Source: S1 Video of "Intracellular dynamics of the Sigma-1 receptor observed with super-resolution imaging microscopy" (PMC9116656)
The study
The authors put a fluorescently tagged Sigma-1 receptor, a chaperone protein of the endoplasmic reticulum (ER) membrane, into human ovarian adenocarcinoma cells (SK-OV-3) and use super-resolution light microscopy to ask where it lies and how it behaves, with and without drugs that activate it.

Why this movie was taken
It is the live-cell recording; most of the other super-resolution images are of fixed cells. The cells express Sig1R-YFP (delivered with a BacMam virus) and are kept at 37°C in 5% CO2; no drug is mentioned for this movie. There is one panel and one channel: brighter, from dark red to white, should mean more YFP signal (no colour key is given). Illumination is a thin inclined laser sheet (HILO, 515 nm). Each movie frame is an SRRF reconstruction from 100 raw camera images of 10 ms exposure, so probably about 1 s per frame and 100 s in all, though this is not stated. No clock or scale bar is visible in the frames supplied.

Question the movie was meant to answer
How is the tagged receptor distributed in a living cell, and does its signal change position over time, and if so how?

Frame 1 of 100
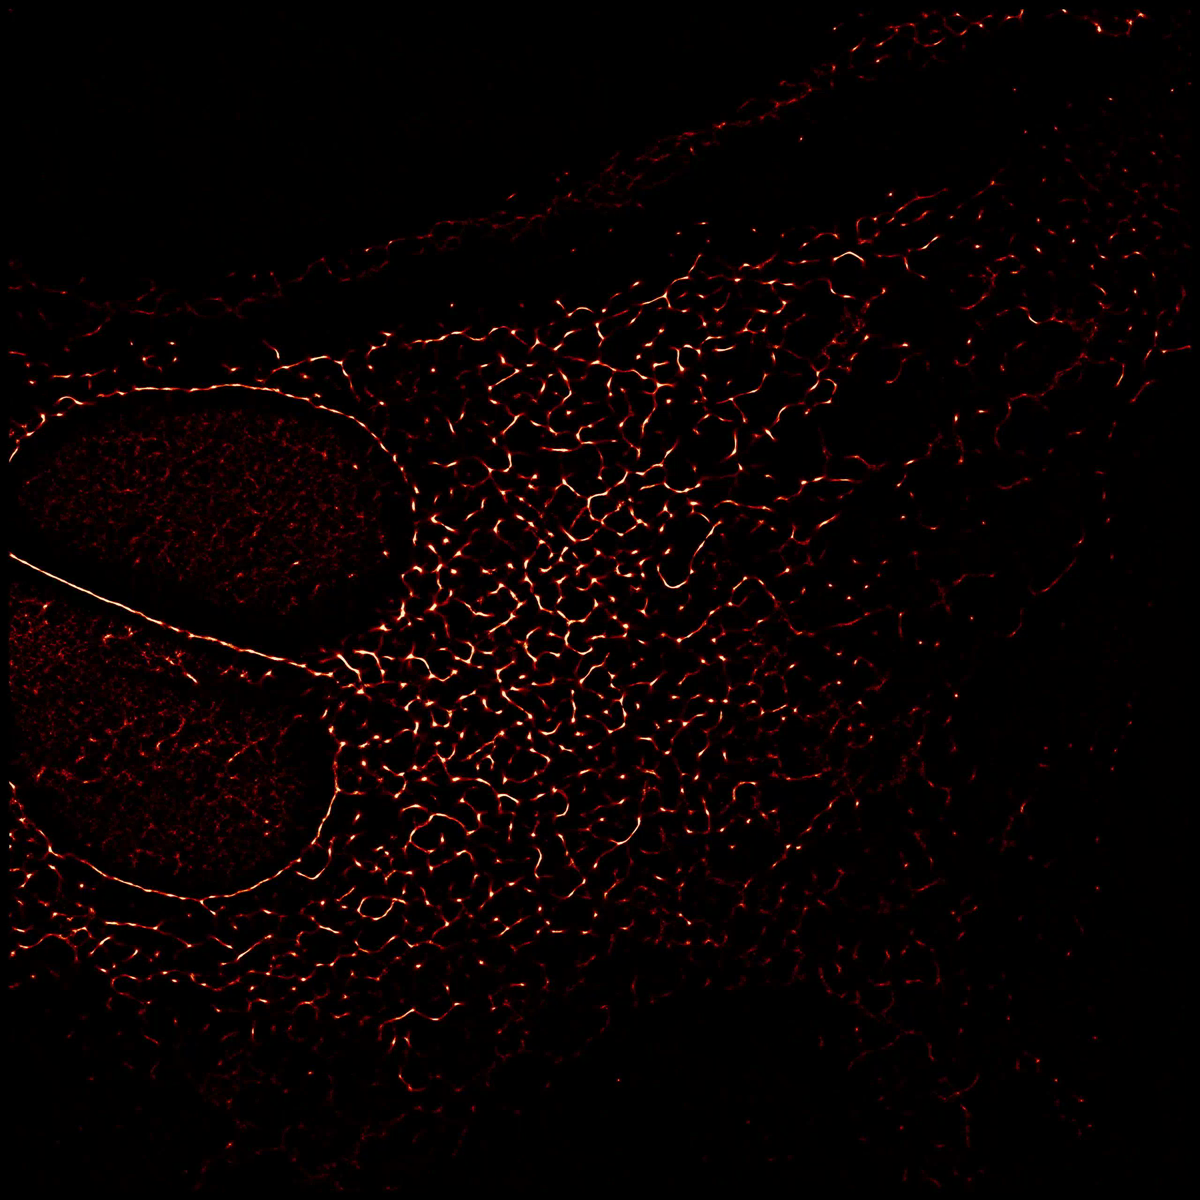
The Sigma-1 receptor is a small chaperone that lives in the ER membrane. That membrane is one continuous system: the nuclear envelope opens into perinuclear sheets and then into a network of tubules joined at three-way junctions. In other work, the receptor gathers at ER–mitochondria contacts, binds the chaperone BiP, and is released by agonists or ER stress to act on channels and other partners. Here, with no drug mentioned, the recording asks where Sig1R-YFP sits at rest and whether it moves, either by travelling within the membrane or because the ER carrying it remodels.

At the start, the receptor already marks both compartments. It outlines two closely pressed nuclear profiles as thin rims, brightest along their shared border, where two envelopes probably lie too close to resolve. No cell boundary separates the network beside them, so this may be one binucleate cell or a lobed nucleus. Beyond the rims, the receptor traces a dense polygonal mesh that becomes sparse and dim toward the periphery, as the ER thins out. Bright spots along the tubules and at junctions could be receptor clusters, but SRRF can also break even labelling into beads. The faint speckle over the nuclei is probably envelope above or below the focal plane, rather than receptor inside the nucleus.

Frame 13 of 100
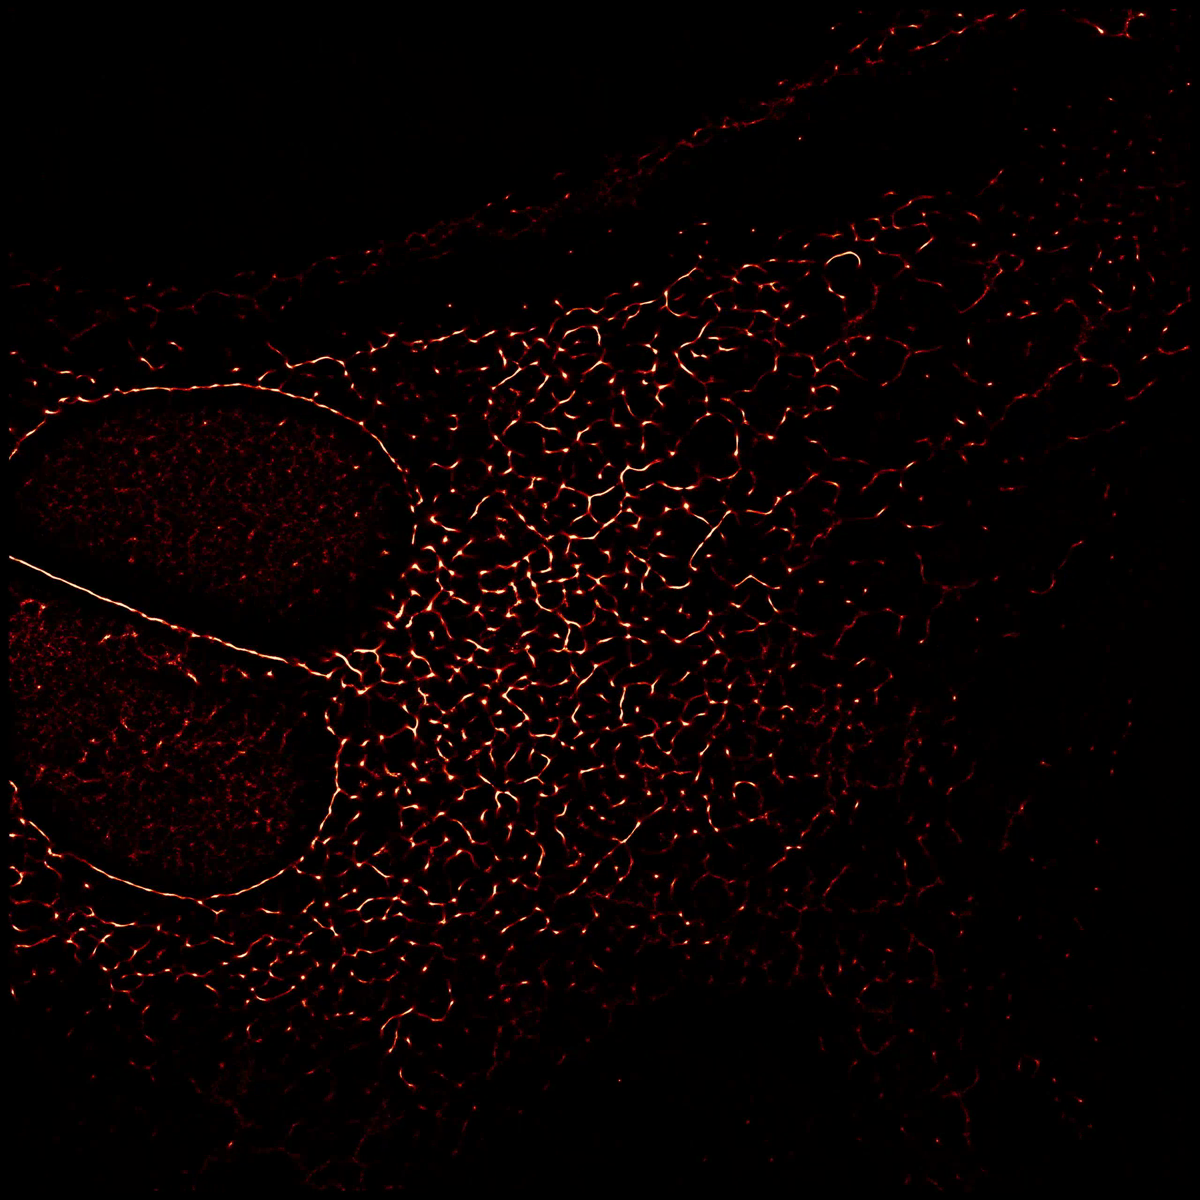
The ER network is remodelling and carrying the receptor with it, while the nuclear envelope holds still. Over roughly 12 s, if frames are about 1 s apart, both nuclear rims and their shared border keep their shape and place, so cell drift or refocusing cannot explain the changes beside them. At the outer side of the dense zone, a hooked tubule comes apart at its bend by about frames 7–9: its outward limb stays as a nearly straight tubule, and its curved foot persists as a separate piece on the nuclear side. The limb also grows beyond the point where a side strand joins it, so by about frame 11 that junction sits along its course instead of at its end. A short arc near the upper margin of the main network becomes a longer, taller curve. Many smaller polygons are redrawn.

In other cells, motors pull ER tubules along microtubules and membrane tension makes junctions slide [PMC11494354]; similar forces probably act here, though no microtubules are labelled. The envelope is probably steadied by the lamina beneath it. Sig1R-YFP remains concentrated around the nuclei, with no net shift outward. Individual bright spots cannot be followed reliably, so receptor travel within the membrane remains unresolved.

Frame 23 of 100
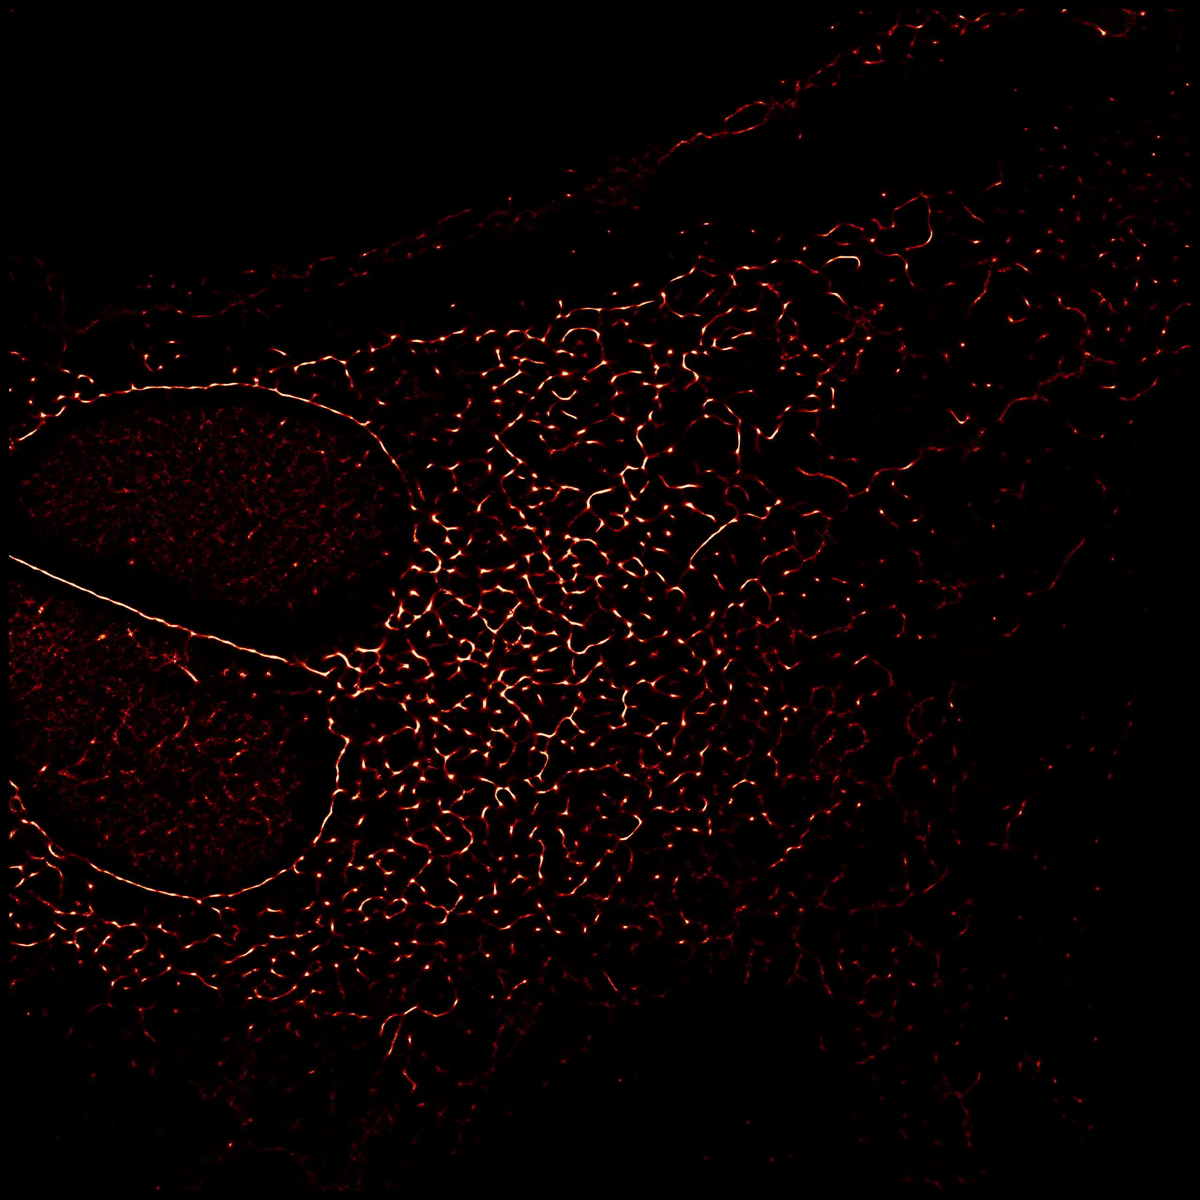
The ER is still remodelling without redistributing the receptor, and several tubules outlast the connections they make. The tubule left from the hook keeps its inner end and course, but the side strand from the nuclear side comes away by about frame 19, and its outer end now bends over toward a neighbouring strand. The curved side of a large polygon just above it also persists. Such long-lived elements are probably anchored, perhaps to microtubules or organelles, neither of which is labelled. Nearby, a peaked tubule lengthens on one side by frame 16, then settles back to a smaller arch that is still standing at frame 23; its outer limb has become faint, so it may have retracted or left the thin illuminated sheet. Near the upper margin of the main network, a rounded arc flattens, and a long hooked tubule appears where there were only short segments.

The nuclear rims hardly move and the perinuclear concentration is unchanged. Sig1R-YFP therefore changes position locally, chiefly with the membrane that carries it, although SRRF may exaggerate the shortest-lived breaks.

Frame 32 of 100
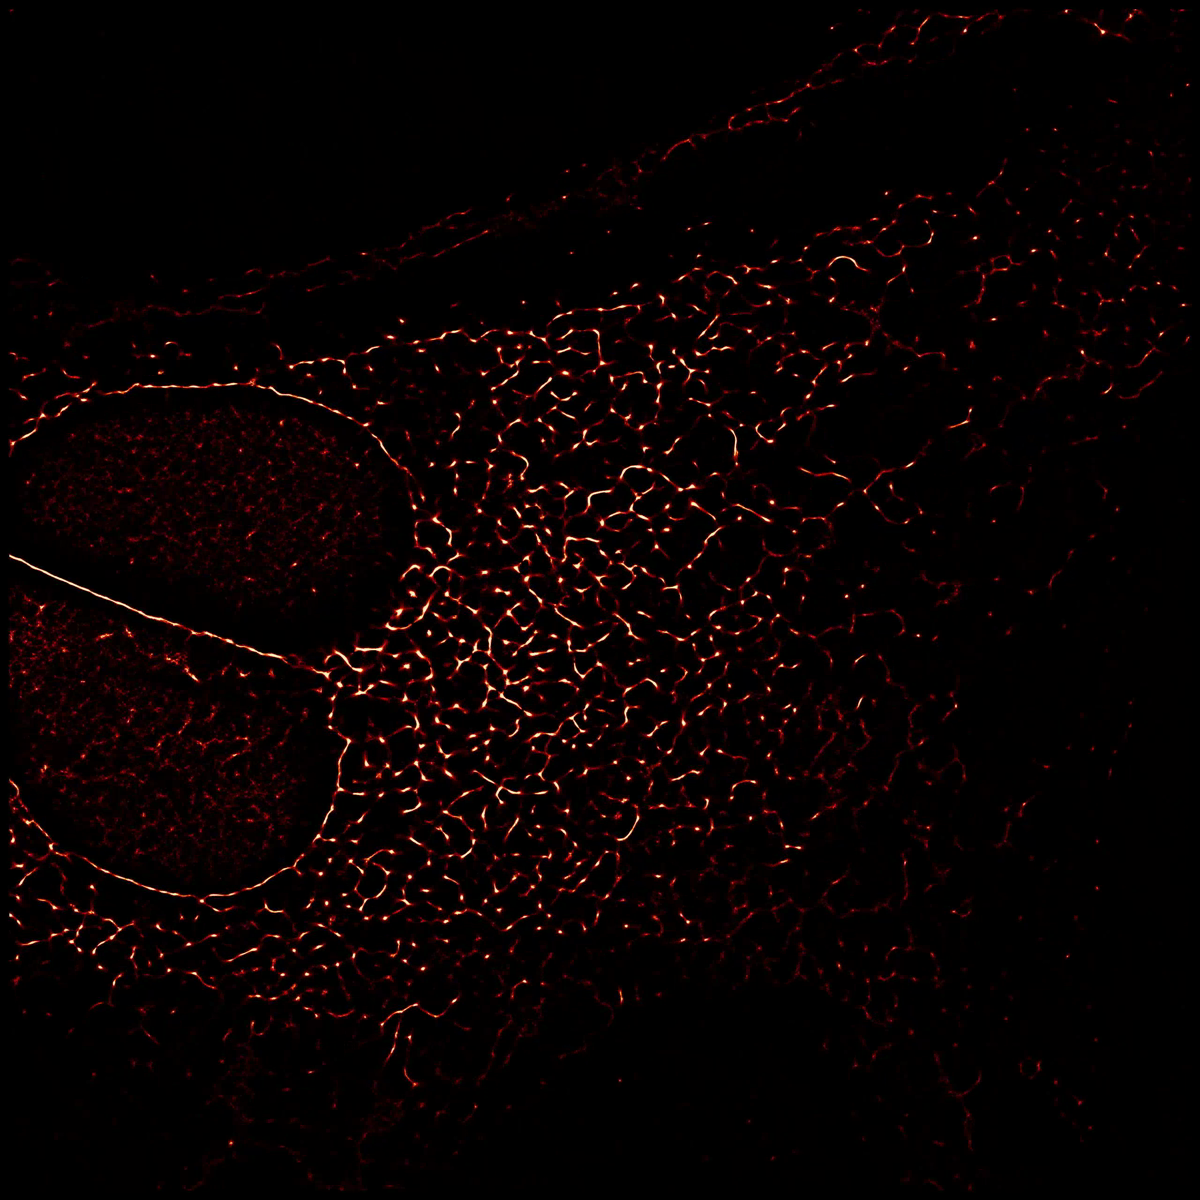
The ER is now rewiring its connections, changing which tubules meet while much of the mesh stays in place. The tubule left from the hook is briefly joined at both ends. Its outer end meets the outward strand at a three-way junction from about frame 24 to 29, and its inner end links again to its old curved foot from about frame 25, making one long continuous tubule. By frames 31–32 the outer link has opened, leaving that end close to a strand from the nuclear side, and the inner link is thinning. Tubules may have fused and parted here, fusion being a step that atlastins drive in other cells [PMC5021524], or existing junctions may have slid; the frames cannot separate these.

Nearer the nuclei, a long strand breaks up as a gap opens, and an arched tubule becomes continuous along the gap's lower side by about frames 31–32. At the upper margin, the flattened arc bows out again and the long hook loses its upper part. Such reversals suggest fluctuating tension or short-lived pulling, rather than directed ER extension.

The shared nuclear border thins near its mesh end from about frame 28, as if the paired membranes come apart or a tubule takes over there. Perinuclear enrichment of Sig1R-YFP is unchanged, so the receptor is being rearranged locally without net export to the periphery.

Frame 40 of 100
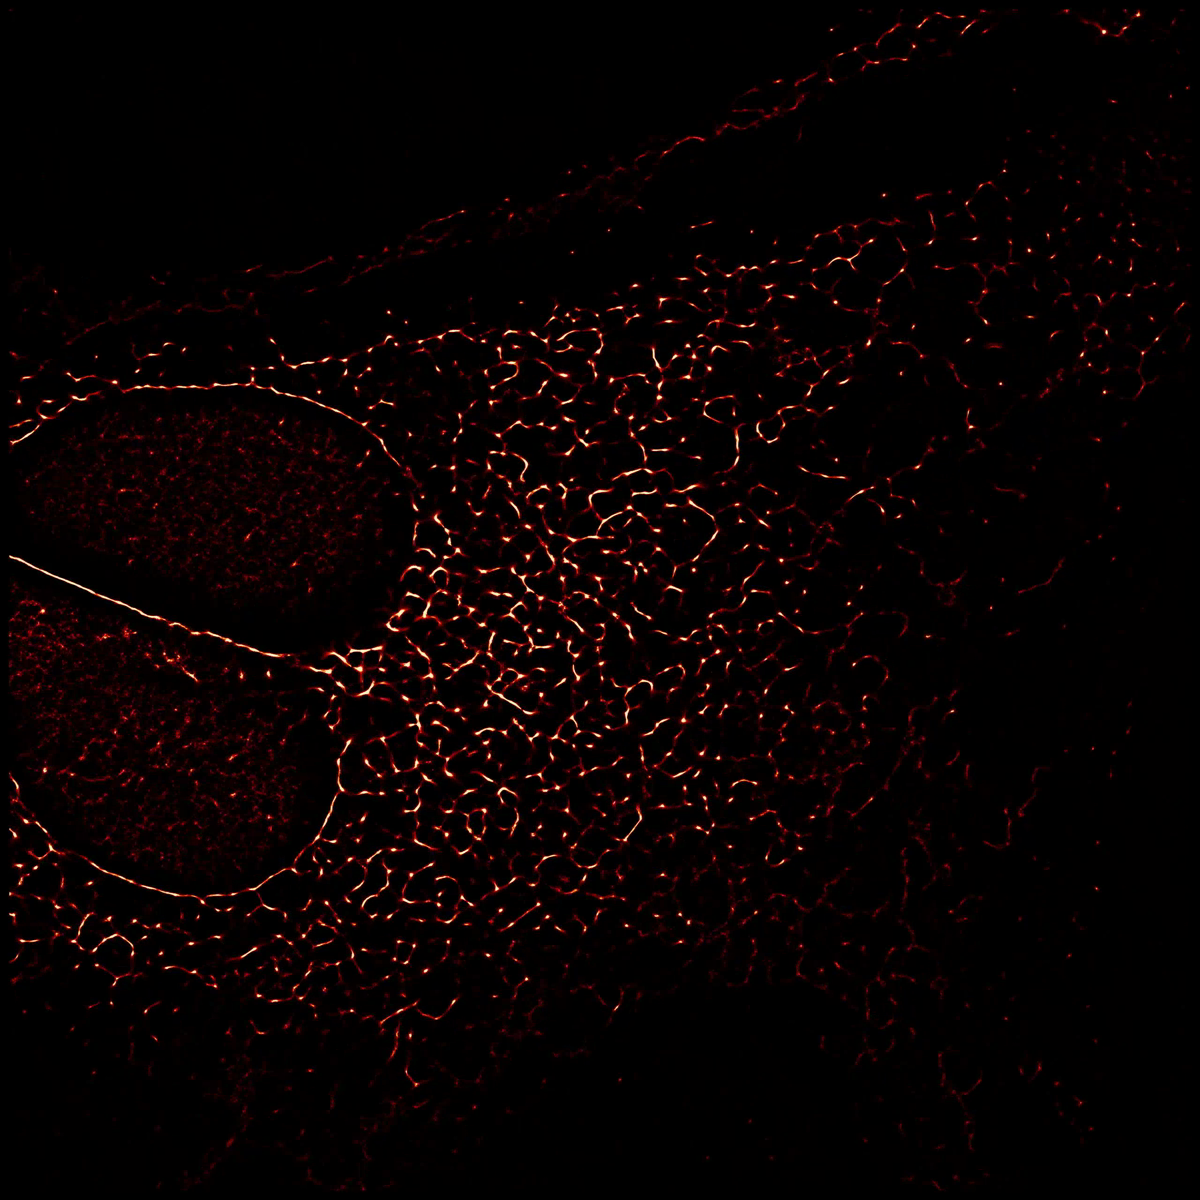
The ER is still reshaping local connections, and the tubule that was joined at both ends a few seconds ago takes a new partner. The strand from the nuclear side meets it by about frames 35–36; the short spur continuing outward then fades by frames 37–38, leaving one bowed tubule that remains to frame 40. Its lower limb keeps its course while its upper part turns along a different path, so the junction probably slid or a branch detached; a branch leaving the thin illuminated sheet could look the same. A free tubule under tension should straighten, so its persistent bow suggests side attachments, and a faint strand does meet the bend by frame 40.

Just nuclear-side of it, the arched tubule loses its hump and becomes a broader, flatter span, as if its ends or tension had shifted. The curved side of the large polygon above persists, consistent with anchoring. The nuclear envelope and perinuclear Sig1R-YFP enrichment also hold steady, so the receptor is again repositioned over short distances with its membrane, without net outward movement.

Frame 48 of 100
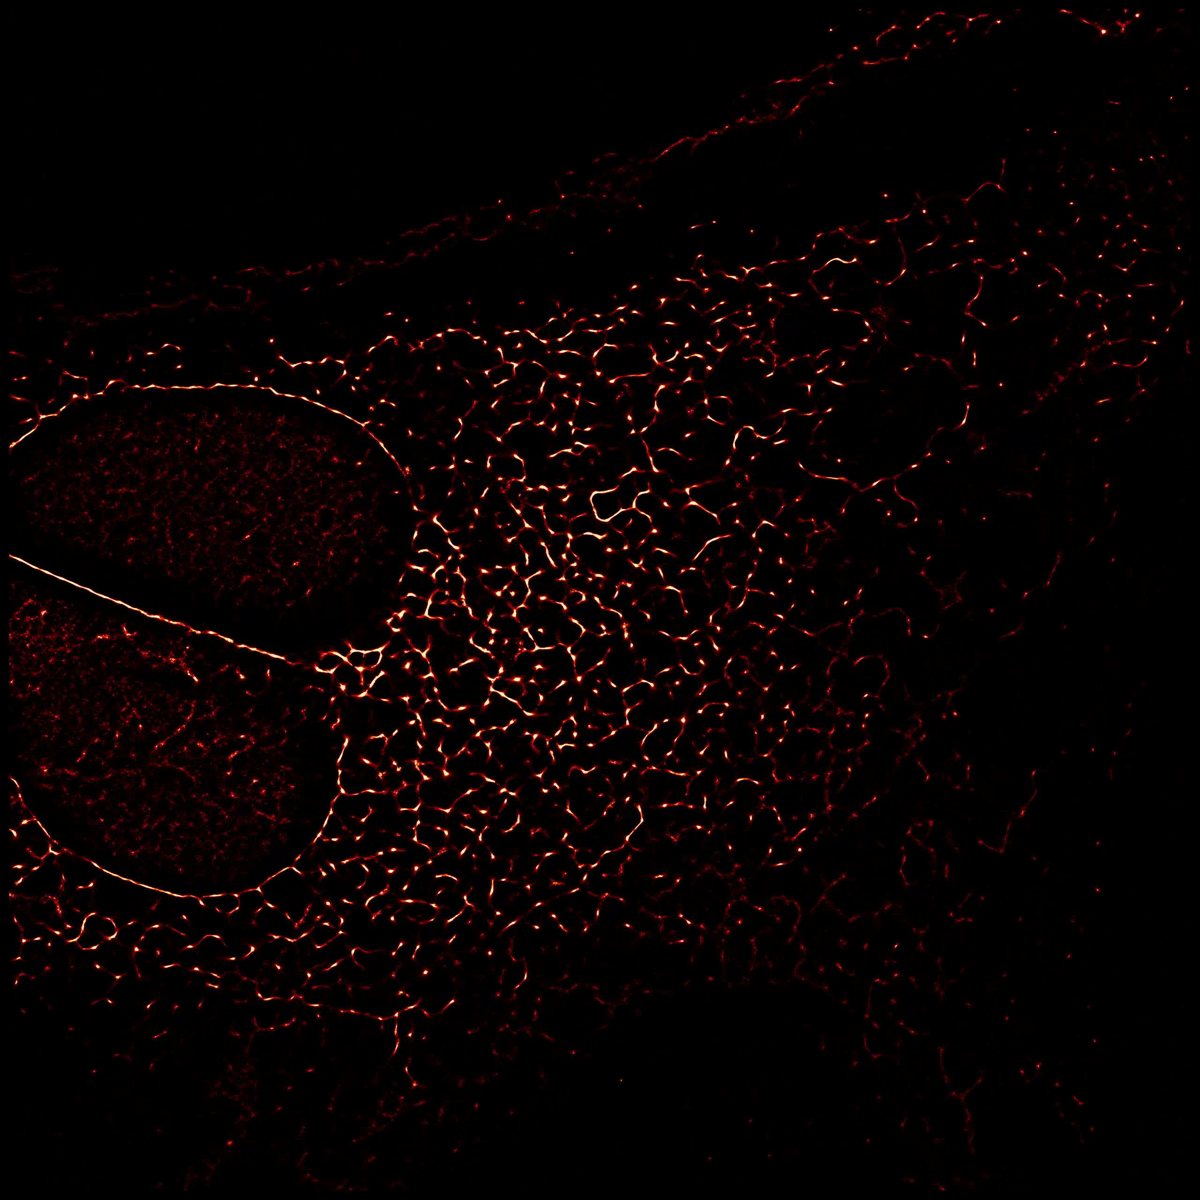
The ER is still exchanging tubule connections, and even elements that looked anchored now change partners. The long-lived curved side of the large polygon keeps its lower end, but by about frame 43 its upper end turns away from the nuclei and runs into the limb of a neighbouring loop, forming an arch that lasts to frame 48. My earlier inference that this whole side was anchored was too strong: only its base appears to be held.

Below it, the bowed tubule opens at its bend by about frames 44–45. Its upper limb keeps its inner end, while its lower limb straightens and points outward, as expected if a junction slid or a branch released and tension redistributed. Just nuclear-side, a strand extends down by frames 42–43 to meet the arched tubule, which becomes the lower side of a small, nearly closed polygon that lasts to frame 48. Tubule fusion or junction sliding would do this; overlapping strands remain possible.

The nuclear rims barely shift and perinuclear Sig1R-YFP enrichment stays put, so these exchanges again move the receptor locally with its membrane, with no visible net export.

